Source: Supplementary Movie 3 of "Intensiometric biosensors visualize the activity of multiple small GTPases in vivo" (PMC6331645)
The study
The authors build sensors for Ras and Rho family GTPases from dimerization-dependent fluorescent proteins. One half is fused to the GTPase, the other to an effector domain that binds its active form; when the halves meet, fluorescence rises. Green and red versions exist. They are tested in cultured cells, neurons and mouse brain.

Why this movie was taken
To record two GTPases in the same cell. A human MDA-MB-231 cell co-expresses R-HRas (red HRas sensor), G-Rac1 (green Rac1 sensor) and Lyn-miRFP, a membrane/volume marker used to normalise the sensor signals. The cell migrates randomly, with no stimulus described. The same cell is shown twice: R-HRas left, G-Rac1 right. Colours are fluorescence ratios, not the sensors' own hues; no colour key is shown, but blue/purple presumably means low and red/white high. Images were taken every 15 s; the printed clock (min:s) runs from 00:00 to 25:45. The file has about 310 frames, so several may fall within one interval. No scale bar.

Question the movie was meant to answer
Where in a migrating cell are HRas and Rac1 active over time, and how do the two patterns compare?

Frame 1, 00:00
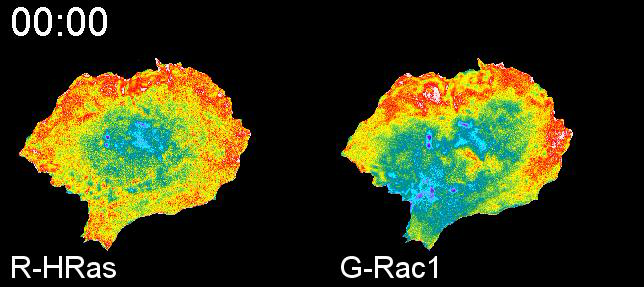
This MDA-MB-231 breast cancer cell appears already polarised, with a broad, ruffled margin opposite a narrow tail, although one frame cannot show which way it is moving. Ras and Rho GTPases are switches: exchange factors (GEFs) load them with GTP and GAPs promote its hydrolysis. GTP-bound Rac1 drives branched actin assembly through WAVE and Arp2/3, pushing out lamellipodia. HRas, held in the membrane by its lipid anchors, signals through Raf and PI3K, and PI3K can in turn activate Rac GEFs. Each sensor rises when its GTPase binds its effector domain, so both can be compared in one cell, here without an added stimulus.

At this moment, Rac1 activity is the more polarised. It is high along the broad margin and its flank, strongest in patches that look like ruffles, and low through the cell body toward the tail, apart from a modest central patch. HRas activity shares the high front but surrounds nearly the whole periphery, including the tail, and dips only centrally, probably over the nucleus and thick perinuclear region. So HRas seems broadly permissive, while Rac1 is probably confined by local GEFs and GAPs. Small low spots coincide in both maps and may be internal membranes rich in Lyn-miRFP, which would lower both ratios, rather than true inactivation.

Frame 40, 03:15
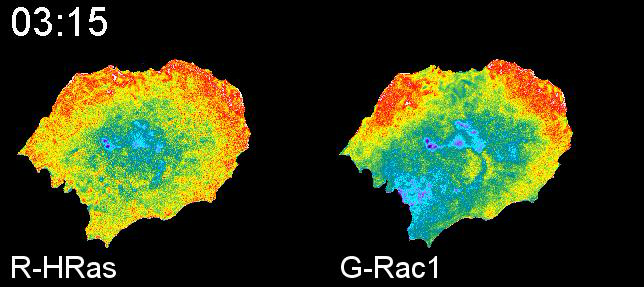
The cell splits its single Rac1-active front into two protrusive domains while its body barely moves. The Rac1 patch on the central front ruffles fades first. Within about a minute a low-activity gap begins to open there, and it then deepens, leaving strong activity in the lobes on either side. The more distal flank loses Rac1 activity more slowly, so on that side the peak is now concentrated at the front shoulder, whose edge has pushed outward and become smoother and fuller. The edge at the gap looks flat but has not stalled: it creeps outward by about 2% of the cell's length, less than the shoulder yet no less than the other, Rac1-rich lobe. Actin growth there probably continues at lower Rac1, so the Rac1 level alone does not predict edge movement.

Local loss of GEF activity or stronger GAP activity could explain the gap. The two lobes may also be competing for shared activators, but this is a guess. HRas weakens only modestly in the gap and stays fairly high around the rim, so active HRas alone does not set Rac1 level. The tail loses its residual Rac1 activity and some HRas activity, yet its tip hardly retracts, so it is probably still attached.

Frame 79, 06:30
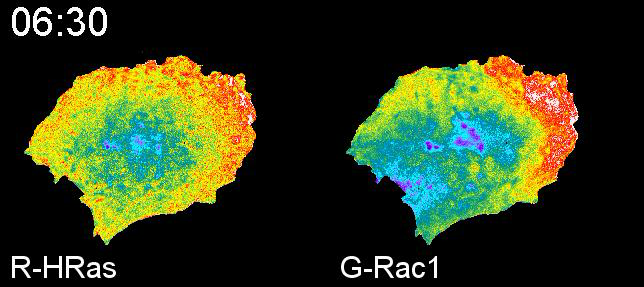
The cell resolves its two Rac1-active lobes into one dominant front. Rac1 activity in one lobe fades steadily from 03:30 to about 06:00, while the opposite lobe strengthens from the start and later spreads down its flank. This fits the suggested competition for activators, though independent local regulation could look the same. The winning margin becomes scalloped and advances slightly, probably through Arp2/3-driven ruffling. At the rear, the margin between the losing lobe and the tail, where Rac1 is lowest, draws in from about 04:15; the corner below the losing lobe follows only near the end, after its Rac1 activity has dropped, while the tail tip stays anchored. The edge at the gap still creeps outward until about 06:00 despite its lower Rac1. The cell thus appears to be reorienting.

HRas also rises at the winning front and declines modestly on the losing side, but stays substantial around the rim. Its bias matches Rac1's with less contrast, which fits shared upstream input or PI3K feedback without showing which leads.

Behind the former gap, a brief Rac1-rich arc condenses into a ring-like spot, then fades within about a minute; HRas shows only a fainter, later spot. It is possibly a dorsal ruffle or a closing macropinocytic cup, although fast movement between channel exposures can distort ratios.

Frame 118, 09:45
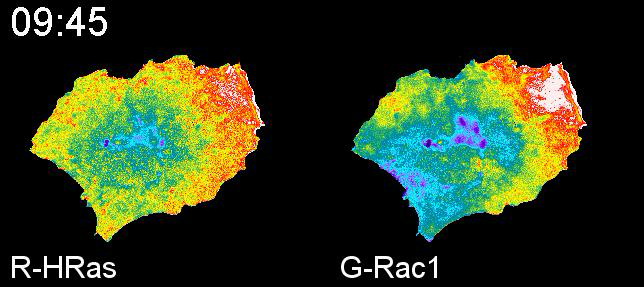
The cell narrows its dominant Rac1 front to one corner instead of keeping it along the whole flank. Rac1 activity there grows from scattered patches into a near-continuous domain, while the lower flank declines unevenly. The corner extends slightly and its margin straightens, consistent with Arp2/3-driven pushing. Local GEF recruitment, perhaps reinforced by PI3K or actin feedback, could sustain such a focus. By the end, the Rac1 peak lies partly behind the edge, possibly in a ruffle folding back.

The losing lobe was not permanently silenced: its Rac1 activity recovers around 08:10, while the corner also strengthens, then fades as the edge at the old gap draws inward. Simultaneous gains weaken the simple competition idea. The tail tip shows a similar brief Rac1 rise and fall but stays in place, while the rear margin smooths as its small spikes retract.

HRas intensifies at the same corner but remains active around the rim, so again Rac1 is the more tightly confined.

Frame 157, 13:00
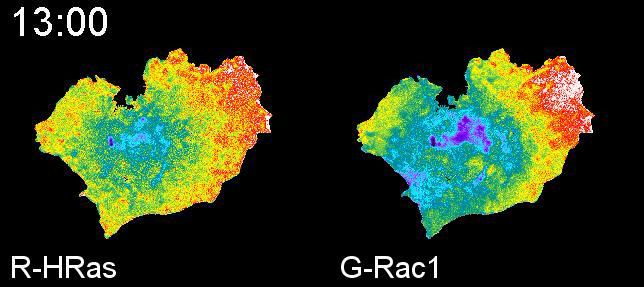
The cell loses the sheet of lamella between its two lobes, at the old low-Rac1 gap. A small hole opens just behind the edge by about 10:40 and enlarges, while a separate notch tears inward from the margin beside it. The two breaches join by about 11:55, leaving a deep cleft with ragged remnants. Rac1 activity was already modest here, so weak Arp2/3-driven renewal probably let the sheet thin, and myosin tension or pulling between the lobes may then have opened it. If the maps mask weak marker signal, very thin membrane could still bridge the cleft.

Meanwhile the dominant front persists: its corner advances slightly and becomes more lobed, although its most intense Rac1 patch shrinks. Rac1 recovers at the far tip of the losing lobe by 13:00, and mildly in the anchored tail, so neither is permanently silenced. The far tip blunts without clearly advancing.

HRas stays high at the front and substantial in both lobes; its persistence near the gap did not preserve the lamella.

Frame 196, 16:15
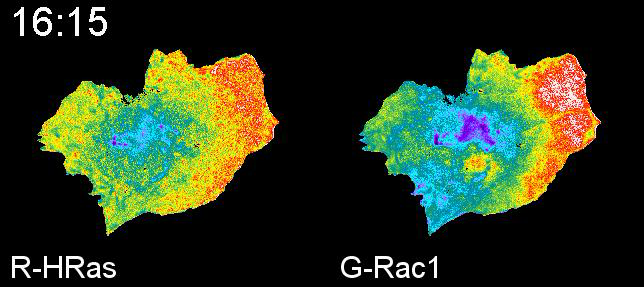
The cell rebuilds a long leading side by adding the lower flank to its dominant front. Rac1 activity reappears as a small focus at the lower flank by 13:30 and joins the corner domain within about a minute. The indented margin between them then moves outward and rounds, as expected if Arp2/3-driven actin growth resumed there. The Rac1 peak broadens until 15:40, and by 16:15 a narrow, less active seam divides it, perhaps a fold or ruffle.

The opposite side weakens. Rac1 declines in the losing lobe and tail, and the margin between them becomes jagged as it draws in, probably leaving adhesion-held points; the tail tip stays anchored. The cleft becomes shallower although Rac1 there stays low, so its edges may be relaxing or resealing.

Near the cell centre, a Rac1 patch intensifies and persists with no clear HRas counterpart. Because both ratios share Lyn-miRFP, normalisation alone is unlikely to explain it; a dorsal ruffle or an internal Rac1 pool could. HRas otherwise favours the same front but remains broad.

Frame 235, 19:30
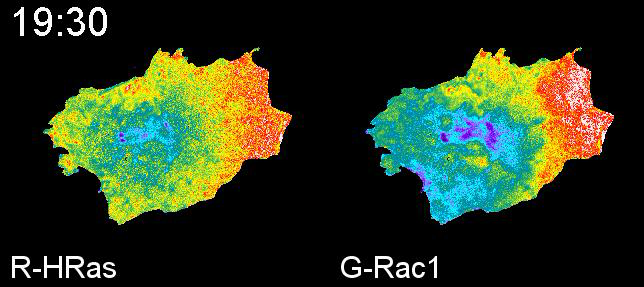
The cell now shifts as a whole toward its dominant front, pushing there while releasing its rear. Rac1 activity strengthens toward the corner's edge, which advances mainly between 17:20 and 18:25 into a squared lobe, probably by Arp2/3-driven growth; activity peaks around 18:25, then eases. HRas intensifies in the same lobe, but still without Rac1's sharp confinement.

The long leading side does not hold: the lower flank loses Rac1 by 17:20 and its margin draws in from about 16:30 to 18:00. Rac1 returns there briefly around 18:00, then weakens again, while the margin stays where it is.

The tail's long-anchored tip pulls in and blunts after 17:50, following the start of the front's push. Adhesion release under myosin tension is likely, though neither is imaged. The losing lobe also draws in slightly, leaving a small knob that may still be attached.

The cleft fills to a nearly straight edge before Rac1 and HRas rise locally behind it, so high Rac1 probably did not start the closure. The central Rac1 patch shrinks to less than half its size but remains distinct from its surroundings at 19:30, while HRas persists in the low-Rac1 rear.

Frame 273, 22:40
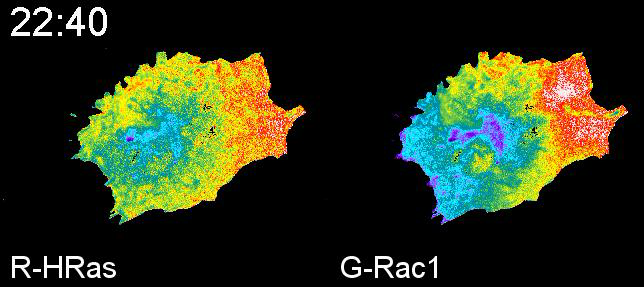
The cell now releases its losing lobe, the strongest rear retraction so far. The lobe creeps in slowly until about 21:20, then draws in quickly, losing most of its area between 21:40 and 22:40. Its knob is absorbed by about 22:10, leaving spikes and a detached fragment that are probably retraction fibres on lingering adhesions. Rac1 falls across the lobe and HRas there dims modestly. Weaker actin renewal, with myosin tension, could explain the release, though neither is imaged. The tail tip holds.

At the front, the lower part of the lobe peaks in Rac1 around 20:00 and creeps outward as a narrowing point. Rac1 is lower in its tip by 22:40, while the peak shifts to the upper part of the lobe, behind the edge. A less active seam separates them, perhaps a fold.

Near the closed cleft, HRas and Rac1 rise together behind the edge by 20:35, then form a fading inward arc, possibly a dorsal ruffle. The margin later becomes scalloped. The central Rac1 patch persists and grows again by 22:10.

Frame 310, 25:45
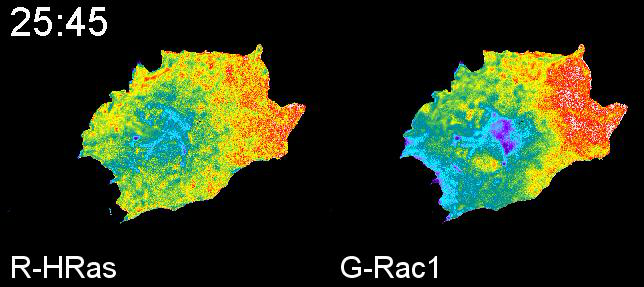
The cell consolidates its front instead of advancing it much. The less active seam dividing the Rac1 domain disappears by 24:45, so it was probably a transient fold. Rac1 also rises in the pointed tip by 24:10, and the point then broadens into a blunt lobe with little forward gain. Arp2/3-driven growth could fill out its sides in this way. HRas stays high at the same tip, rising little. The upper margin of the front fills outward slightly, and its corner sends out a short spike by 25:00. The retraction of the losing lobe slows and stops by about 24:00.

Behind the old cleft, an interior Rac1 patch flares around 24:10 to 24:45, with a weaker HRas rise, then breaks up by 25:45. A dorsal ruffle is likely, and shared membrane folding may contribute to both ratios. The nearby margin first draws into deeper scallops, probably between remaining adhesions. By 25:45 part of it beside the retracted lobe has filled into a smooth bulge, although Rac1 there is only moderate, so strong Rac1 is not needed for every edge movement.

The tail tip holds and the central Rac1 patch persists. HRas remains substantial in the Rac1-poor rear, keeping the contrast seen throughout: broad HRas, confined Rac1.

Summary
GTP-loaded Rac1 drives Arp2/3-branched actin at protruding edges, whereas active HRas signals through Raf and PI3K and may feed into Rac activation. This unstimulated cell began with a broad Rac1-active front and flank (00:00). By 03:15 a gap had split that domain into two lobes, and by 06:30 one lobe dominated. Rac1 then focused on one corner (09:45), despite brief recoveries elsewhere. Sheet lamella at the old gap opened into a cleft by about 11:55 and had refilled by 19:30. The dominant lobe gained ground in pulses throughout, fastest at about 17:30–18:30; the tail tip began pulling in after 17:50, and the losing lobe retracted sharply at about 21:20–22:40. By 25:45 the cell's centre had shifted toward its Rac1-rich front by about 22% of its starting length, partly through loss of the rear. Local Rac1 activation with actin-driven pushing, followed by myosin-powered release of rear adhesions, probably explains this migration, although actin, myosin and adhesions were not imaged.

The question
The movie answers this partly. Where each GTPase is active in this cell is fairly clear: Rac1 is concentrated in the leading domain and low at the rear, while HRas favours the same front but stays substantial around the periphery. On the display scale Rac1 varies about two to three times more around the rim than HRas. The two maps become more alike as the cell polarises (correlation about 0.6 at 00:00, 0.8 from 09:45 to 22:40). Rim fluctuations of the two coincide to within about 5 s, so neither visibly leads, and local Rac1 tends to peak 10–20 s after fast edge advance, a weak correlation (about 0.24). In other cells Rac1-GTP rises before protrusion and dips at peak edge speed (PMC8942371), so timing need not be simple. Whether either GTPase controls the other remains unresolved. With one cell, no colour key and possibly different sensor ranges, the degree of contrast is uncertain. The shared marker could also add common patterns and favour zero lag.

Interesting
First, a central Rac1-high patch beside the low-ratio cell centre recurs from 00:00 to 25:45 without a clear HRas counterpart. It could be an internal Rac1 pool or a dorsal structure. Confidence that it is Rac1-specific is moderate; its identity is uncertain. Endosome, nuclear and actin markers, z-stacks and a binding-dead sensor would test this.

Second, edge movement at the gap did not track Rac1 level. The edge crept outward until about 06:00 while Rac1 there fell, then retreated and tore into the cleft, which later filled before Rac1 rose locally. Weak actin renewal may allow rupture after a delay, while closure may need little Rac1. Confidence is low to moderate, since masking could hide thin membrane. Unmasked membrane imaging, local photoactivation of Rac1 and myosin inhibition would help.

Third, HRas changed from near-uniform rim activity to a front-biased gradient as Rac1's front stabilised, mainly because the rear dimmed while the front held. This could reflect PI3K or actin feedback, or shared input. Confidence in the trend is moderate, in the mechanism low. Optogenetic Rac1 activation, acute PI3K inhibition and cross-correlation across many cells could separate these possibilities.

